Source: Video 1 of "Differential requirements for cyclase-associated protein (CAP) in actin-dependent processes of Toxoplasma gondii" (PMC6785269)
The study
The authors delete CAP, a predicted actin regulator, from this intracellular parasite, add back the whole gene or single isoforms, and test processes that depend on actin.

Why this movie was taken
It is one of four live recordings, one per strain, in an assay of exit from host cells (egress). This one is the comparison strain, ∆CAP^CAP: type I RH tachyzoites whose own CAP was excised and replaced with an HA-tagged wild-type copy. Parasites express mCherry (red, marks the parasites); the human foreskin fibroblast host cells carry no stated label. Parasites had grown for about 30 h inside a parasitophorous vacuole. BIPPO (50 µM), a phosphodiesterase inhibitor that raises parasite calcium and is used to induce egress, was added at 0 s. Single panel, Nikon Ti-E microscope, 37 °C, one image every 1.8 s; the printed clock runs from 0 to 118.8 s. The file repeats frames. Scale bar 10 µm.

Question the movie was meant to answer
After BIPPO, do the parasites leave the host cell, when, and how do they move?

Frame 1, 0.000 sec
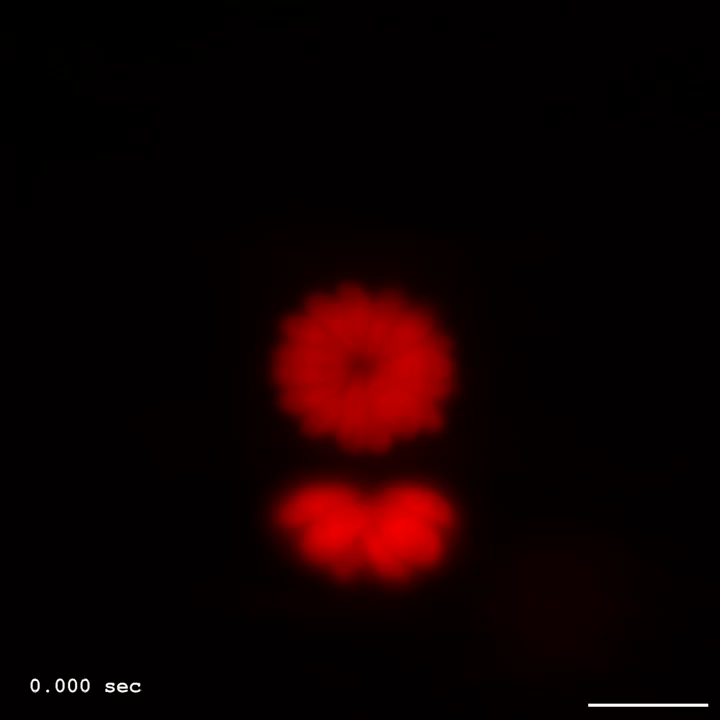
Tachyzoites of Toxoplasma are growing inside an unlabelled fibroblast, each clone enclosed in a parasitophorous vacuole whose membrane is also unseen here; cytosolic-looking mCherry shows only the parasites. The upper vacuole holds a rosette about 15 µm across, with parasites packed like petals around a dim centre. From other work, this arrangement arises because daughters of repeated synchronous divisions stay joined at their basal ends to a residual body, in an actin-dependent network, with apical ends facing outward. The dim centre probably marks that residual body. The lower group, in two lobes, is probably a second vacuole with fewer parasites or a rosette seen from the side.

BIPPO should raise cyclic GMP by blocking its breakdown, activating protein kinase G and releasing calcium. In known egress, calcium-dependent kinases then trigger microneme secretion, delivering adhesins and a perforin that weakens the vacuole membrane, while myosin A pulls on short actin filaments to drive gliding. CAP is predicted to regulate the actin monomers feeding those filaments, so this complemented strain tests whether restored CAP supports exit.

At 0 s, BIPPO has just been added and both groups are compact, with no parasite outside them. They still look like intact, resting vacuoles, although a single frame cannot show movement.

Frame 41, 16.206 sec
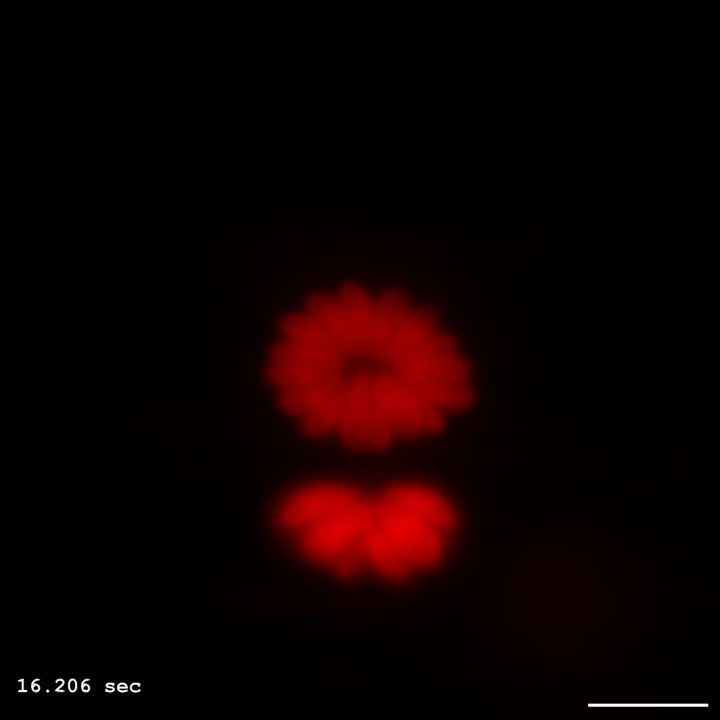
The parasites in the upper vacuole have begun to respond to BIPPO. For about the first 7 s the rosette is still, then by about 11 s its flank cells start to shift outward. By 16 s the rosette has widened from about 15 to 17.5 µm, mostly on one side, while its other axis is unchanged. The basal ends are drawing apart too, since the dim centre has opened into a wider gap and the petals look more separate. This selective displacement argues against simple drift or uniform swelling.

The delay probably covers the rise in cGMP and calcium, and the slow push, about 0.2 µm/s, probably reflects the first motor activity against neighbours, vacuole membrane and residual-body connections. Loosening of those connections or early weakening of the membrane could contribute, but neither is visible.

No parasite has left. The lower group barely changes, so vacuoles given the same drug are not responding in step.

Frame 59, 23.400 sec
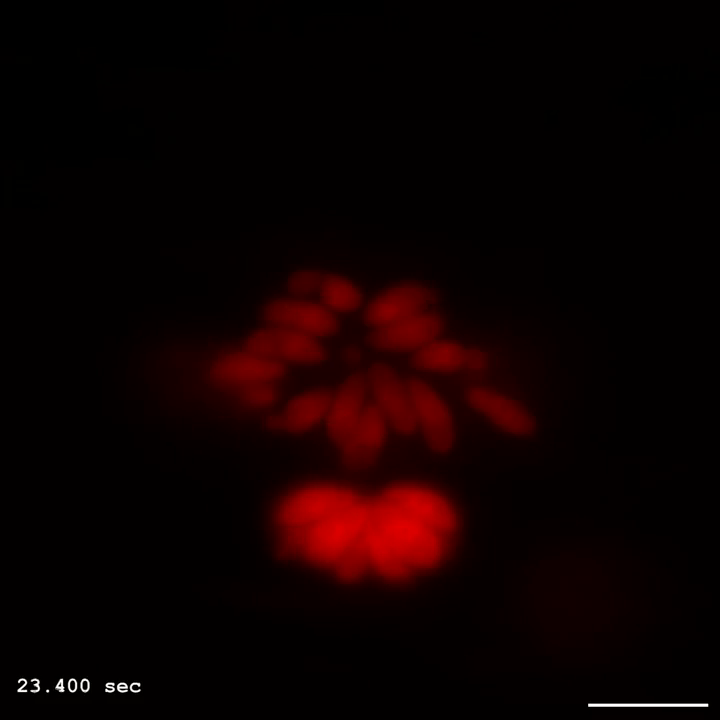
The upper vacuole is now breaking up as its parasites switch from pushing to motility. One flank parasite moves out by 18 s, separates by 19.8 s and then blurs out of focus; within about 4 s the rest have drawn apart and are moving outward, some faster than others. Leading tips advance roughly 1–1.5 µm/s, within the range known for gliding, and travel along each cell's long axis, arguing for active movement driven by the actin–myosin motor rather than passive spilling.

The basal ends have left the centre, where a small dim remnant, possibly the residual body, stays behind, so the connections holding the rosette have probably given way. One parasite on the flank opposite the first leaver looks pinched near its leading end, perhaps squeezing through a tight opening in the vacuole or host membrane, although an overlapping neighbour could look similar. With both membranes unlabelled, escape from the host cell remains unproven.

The lower group is still compact, but a faint bulge on one lobe may mark its delayed start.

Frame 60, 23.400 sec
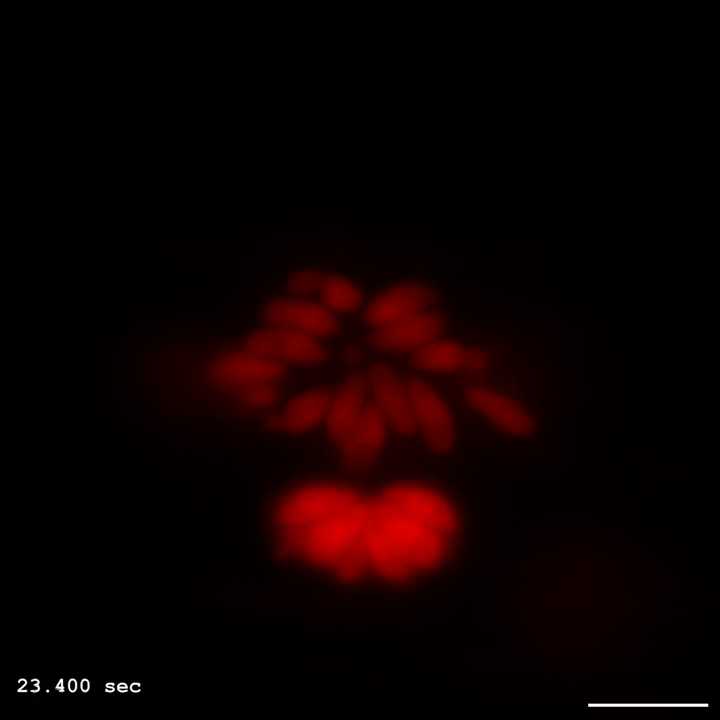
The parasites cannot be said to have done anything new here: this is the same 23.4 s exposure repeated, with every cell of the dispersing rosette and the compact lower group in an identical position. No biological time has passed, so the stillness is not a pause in gliding and says nothing about motor activity or calcium.

The held moment does show that a second parasite, on the lower flank of the rosette on the first leaver's side, also has a dim, narrowed outer end, like the pinched cell noted on the opposite flank. If both are constrictions, parasites are probably squeezing out through separate openings rather than one shared breach. A neighbour lying partly out of focus could give the same outline, and only their next movements can separate these readings.

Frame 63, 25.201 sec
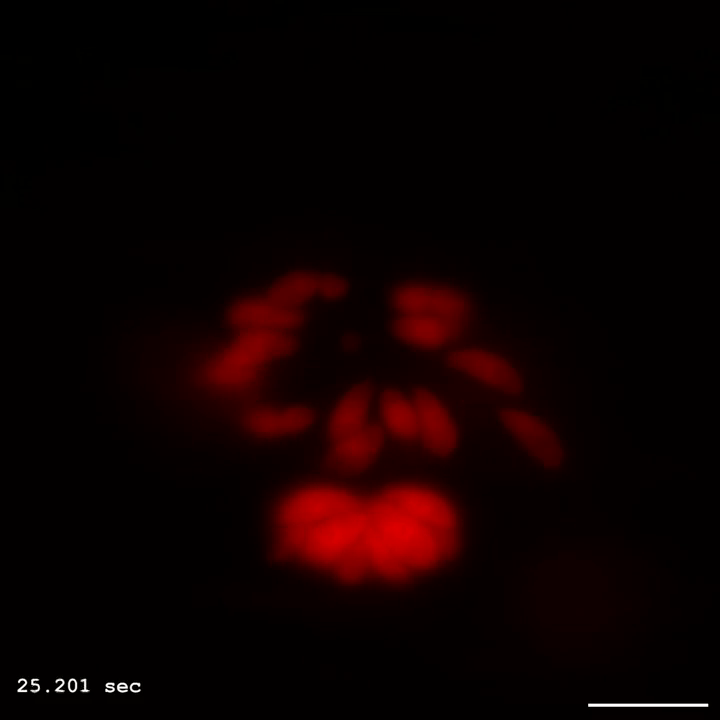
The parasites are squeezing out through tight openings, and those that get past them glide away quickly. The two outlines flagged earlier now favour true constrictions over overlapping neighbours. In the lower-flank cell on the side opposite the leading free parasite, the waist has shifted from near its front to mid-body yet stays at almost the same spot, as expected if the cell is threading through a fixed ring in the vacuole or host membrane. The pinched cell behind the free parasite is now a smooth crescent, with only its rear tapered where the narrowing had been.

These two leading cells moved about 3.5 µm in 1.8 s (nearly 2 µm/s), whereas the waisted cell made about 1 µm/s or less, probably because the opening resists its actomyosin drive. The cells facing the lower group hardly advanced, perhaps through later activation or obstruction. The central remnant stays behind, and the lower group remains compact.

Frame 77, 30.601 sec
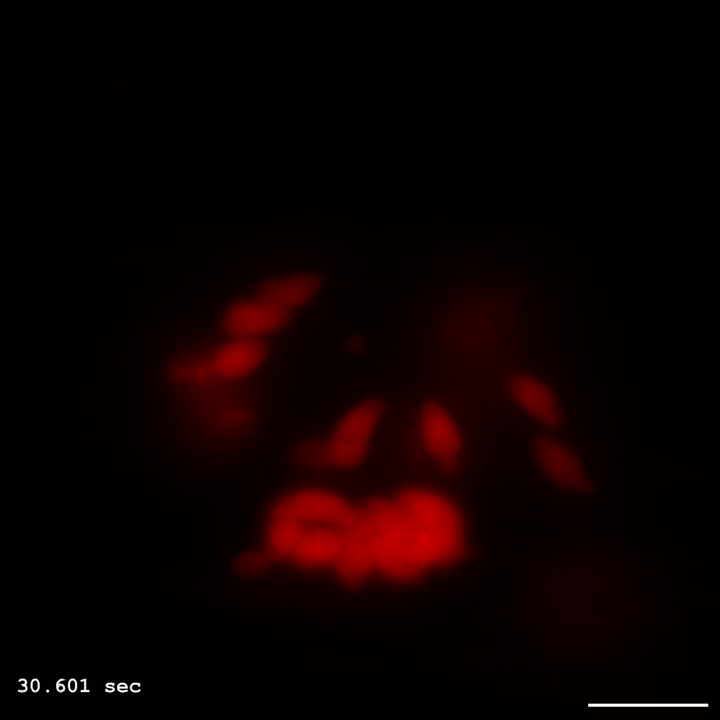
The lower group is now activating, roughly 15 s after the upper one. A blunt parasite end has pushed about 3 µm out of one lobe since 25 s, at about 0.5 µm/s, behind a narrow neck, and a gap has opened among the parasites in that lobe. The delayed threshold therefore seems to lead to the same motor-driven breakout.

In the upper group, constrictions now affect more cells. One parasite on the far flank has a thin front and a bulky rear, and one facing the lower group has barely moved while a narrow tip emerges ahead of it. Its neighbour only looks bent at a waist: two separate outlines lay there at 25–27 s, so it is more likely two overlapping parasites, one of them sinking out of focus. The earlier waisted cell and the pair behind the free parasites have left focus, so some cells are moving in depth.

The two free parasites have slowed to about 0.6–0.9 µm/s, with tapered fronts. They may be meeting a second barrier, such as the host membrane, or tilting as they turn. The remnant stays put.

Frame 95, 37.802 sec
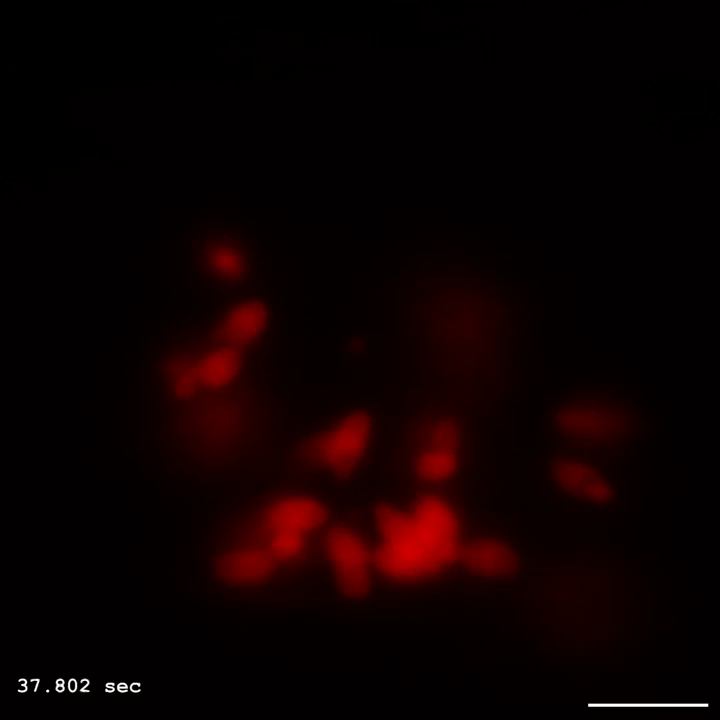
Both groups are now breaking out, with most parasites limited by narrow passages. The clearest case is the upper-group cell facing the lower group: its small tip has swelled into a rounded front while its rear shrank and dimmed, and the waist stayed almost fixed although the front barely advanced. That is the signature of a body being pulled through a tight ring, probably by actomyosin acting on adhesins.

The lower group's lobes have separated and one parasite between them has come loose. Another has emerged from the opposite end, its front advancing about 4 µm in 7 s behind a neck. The remaining parasites on that side stay packed, so activation is still uneven.

On the far flank, one parasite led with a narrow tip, turned sharply and moved off at about 0.8 µm/s. By 37.8 s its 6 µm body has shortened to a round spot without its front going further, so it is probably tipping upright or diving rather than gliding away in the plane.

The two cells called free earlier may not have been fully clear: one has slowed to roughly 0.3 µm/s with a faint waist near its front, consistent with a second barrier, perhaps the host membrane; the other is leaving focus.

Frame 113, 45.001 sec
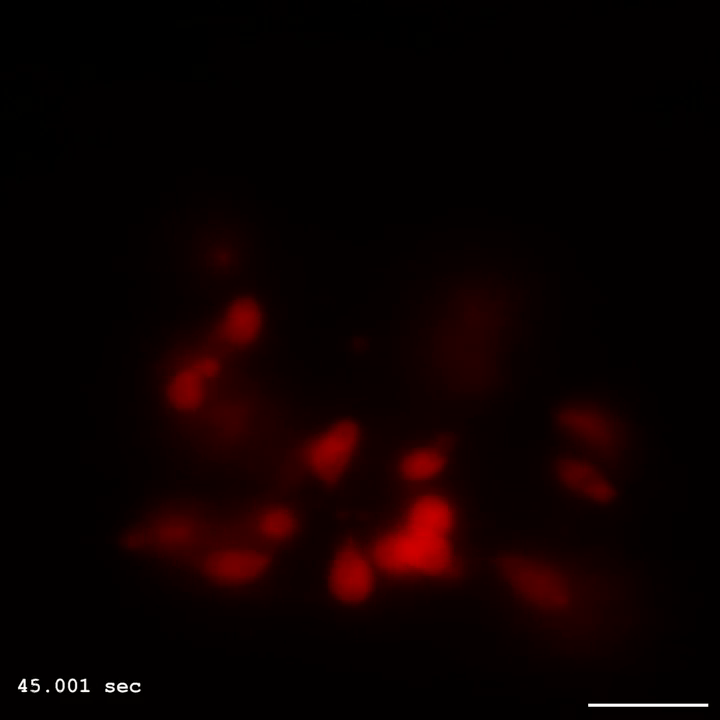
Several parasites are completing slow passages through narrow openings. On the far flank of the upper group, one cell's rear bulb shrank to a knob while its small tip swelled into the main body. This took about 7 s, with the waist nearly fixed and the front advancing only about 1 µm, so motor force is probably going into deforming the cell through a ring. The upper-group cell facing the lower group has reduced its rear to a faint stub and is turning aside.

The lower group does the same. One parasite drew its rear into a thin tail, then pulled it in by about 43 s. The parasite called loose earlier now has a tapered rear, so it was probably still threading an opening. The one leaving the opposite end lost its visible link and moved about 4 µm, suggesting release. Where the lobes have parted, two faint specks, far smaller and dimmer than parasites, stay behind. They may be residual-body material like the upper group's remnant.

Another tapered cell has appeared beyond the first lobe, but several parasites remain packed, and the leading pair has nearly stalled. Which membrane forms each ring remains unresolved.

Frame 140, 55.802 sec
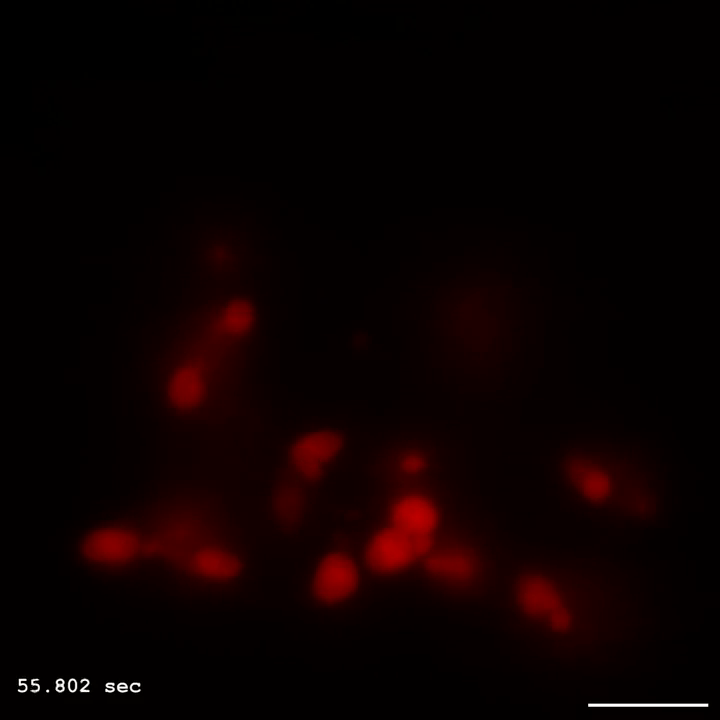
The lower group's later parasites are now squeezing out one at a time, and a cell that had seemed released has met a second obstacle. At the edge of the packed cluster, one body shrinks to a small knob while a dimmer, elongated front grows outward. At the group's outer end, another parasite's small tip swells into a full body as its rear fades. Its neck stays nearly fixed and its front advances only about 0.3 µm/s, as expected if force goes into threading a ring.

The parasite released earlier from the opposite end develops a small knob at its leading edge from about 50 s. This suggests it cleared one barrier and is entering another, perhaps vacuole then host membrane, so the earlier "release" was probably partial.

In the upper group, one far-flank cell has drawn in its rear knob by about 54 s without gliding off. Of the two leading cells, the defocused one starts moving again from about 52 s: its blur slides past its stalled partner, and by 55.8 s a dim tip shows beyond it. Its stop was therefore probably a pause in depth rather than an end to gliding. At least two lower-group parasites remain packed, so activation is still staggered.

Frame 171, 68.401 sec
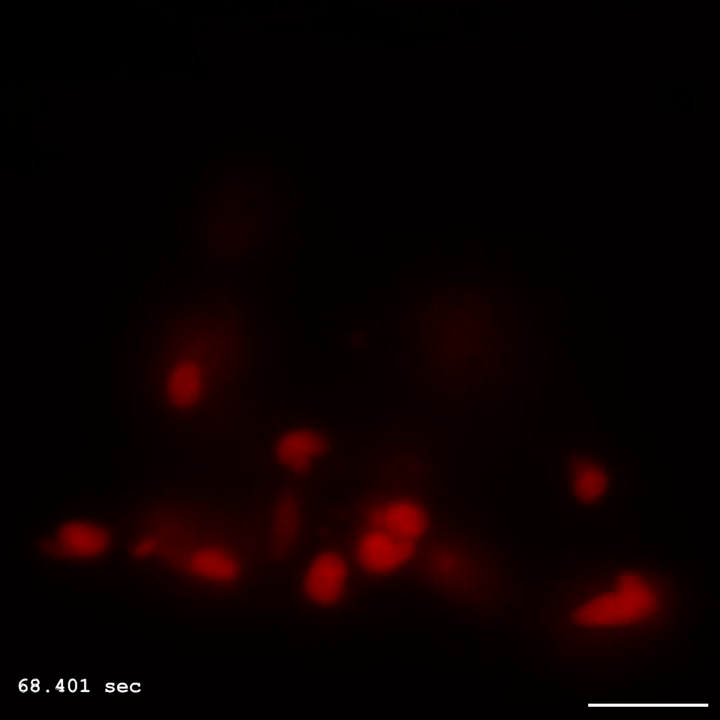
The parasite that met a second obstacle gets through it and resumes gliding. From 55.8 to 63 s its leading knob swells into the main body while the rear empties, the waist stays nearly fixed and the front gains only about 0.3 µm/s. Once the rear narrows to a tail, the front speeds up to about 1 µm/s and the cell swings aside. Slow threading followed by sudden release suggests that the ring, rather than a weak motor, was limiting speed. This may be its exit from the host, but the membrane is still unseen.

Nearby, another parasite comes into focus and glides as an elongated, curved cell at about 0.6 µm/s, apparently overlapping the first by 68 s. It is probably the leading cell whose blur was passing its partner at 52–56 s, so a long stall did not end its motility; that partner stays in place and rounds up. In the upper part of the field, one bright body shrinks to a point and vanishes by 59 s beside a diffuse, out-of-focus one, probably its rear being drawn through an opening as it moves in depth. A small knob above the packed cluster fades similarly. At least two parasites remain packed, so exit is still incomplete.

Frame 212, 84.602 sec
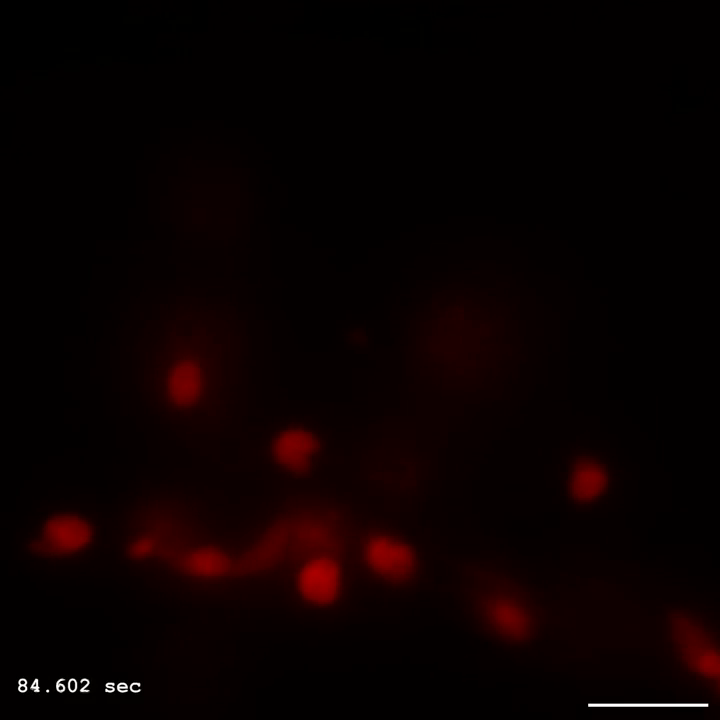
The packed cluster is coming apart as another late parasite escapes. A small tip beside the upper packed cell grows while its bulk empties, and by about 74 s nearly all of it lies on the far side, consistent with threading another tight opening. The cell then glides toward the middle of the scattered group at about 0.5 µm/s, blurring as it changes depth. Its former partner, still slightly notched, barely moves.

At the outer end, the two overlapping parasites separate along nearly the same path. The leader reaches the edge of view by about 74 s and one follows, so gliding continues after breakout. A defocused cell between them and the cluster advances about 7 µm, then stalls near 79 s as its front brightens, either at a new constriction or rising into focus.

Several other parasites scarcely move. Their rounded outlines could mean they are upright, held at a barrier or pausing, so leaving the vacuole does not ensure sustained gliding.

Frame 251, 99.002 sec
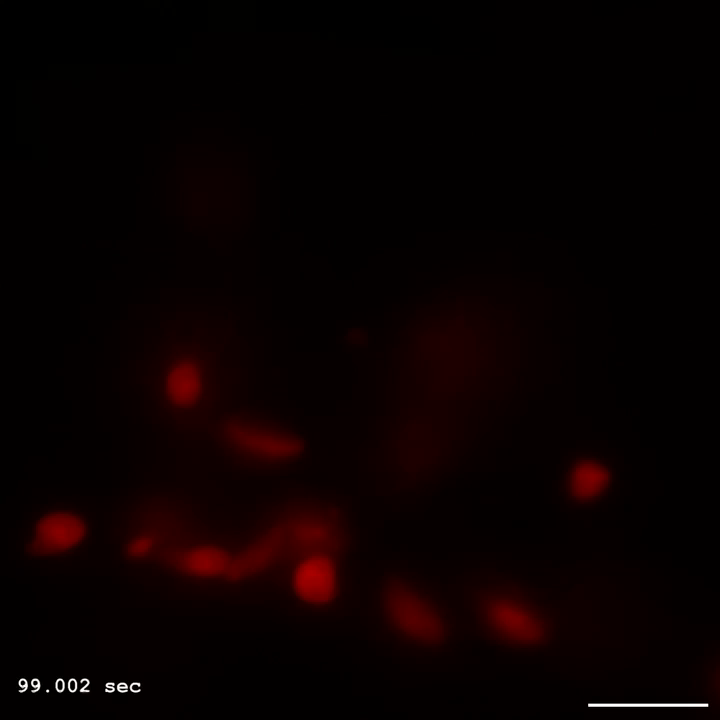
Two of the rounded parasites that were barely moving now change posture, which favours curled or upright cells over cells held at a barrier. One, an upper-group cell that faced the lower group, opens from a C shape at 86 s into an arc by 90 s and a nearly straight body about 6 µm long by 92 s. The notch in its outline was therefore probably the inside of a bend rather than a ring constriction. It then creeps only about 0.2 µm/s, so straightening does not by itself bring fast gliding.

The other is the last cell of the packed cluster, beside the brightest rounded cell. It extends a dimmer front while its bulky end fades between 86 and 92 s. With no clear waist, tipping from upright to lying fits at least as well as threading an opening. It then glides away at about 0.5 µm/s, probably powered by actomyosin, so the lower group's cluster has now fully emptied.

The outermost parasite glides out of view, while several others hardly move. Motility thus persists nearly 100 s after BIPPO, but intermittently and unevenly.

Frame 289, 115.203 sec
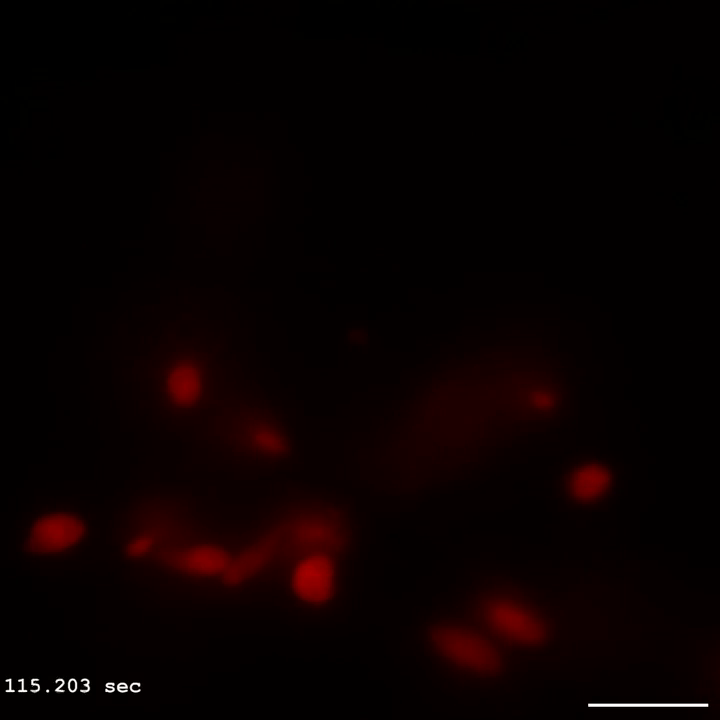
The scattered parasites are now mostly quiet, with gliding limited to a few cells. The one that set off from beside the brightest rounded cell keeps going along its long axis at about 0.3–0.4 µm/s, curving gently and drawing alongside a stationary neighbour. Its steady pace and constant shape fit actomyosin-driven gliding without a constriction, though it is well below the early peak of nearly 2 µm/s.

The parasite that had straightened keeps creeping the same way until about 108 s: its trailing end follows by about 1.4 µm, at roughly 0.15 µm/s, and then stops. Its leading end dims meanwhile, so the visible body shortens from about 6.6 to 4.8 µm. It is probably tilting or moving out of the focal plane, so its straightening led to a slow, short glide at most.

Another, long defocused, brings a small tip into focus near 110 s. The tip then stays put, perhaps touching a surface; threading an opening is possible, but its body is too blurred to tell.

The rest hardly move. Both groups have dispersed, but falling calcium, poor attachment or trapping in host material could each explain the stalling.

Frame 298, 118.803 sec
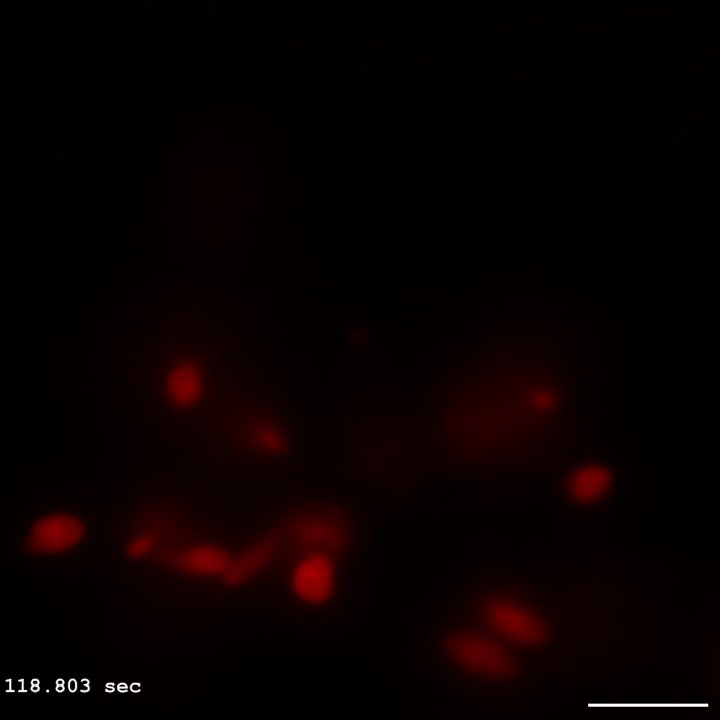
At the end of the recording, one in-focus parasite is still gliding while most others rest. It advances about 1.2 µm alongside its stationary neighbour, holding about 0.3 µm/s on a shallow curve without changing shape. Actomyosin drive therefore persists nearly two minutes after BIPPO, and its neighbour's stillness suggests that local attachment or cell state, rather than the drug alone, sets who moves.

Behind the small stationary tip, a blurred streak gathers into a rounder patch and leaves a second, fainter patch several µm away. This is probably two parasites separating out of focus, or one being drawn through an opening; the blur cannot decide.

For this CAP-complemented strain, both groups dispersed after BIPPO: the upper began moving by about 11 s, the lower by about 25–27 s, with slow squeezing, bursts of gliding and then stalling. Clearance of the host cell by every parasite remains unproven without a visible membrane, and CAP's contribution needs comparison with the knockout.

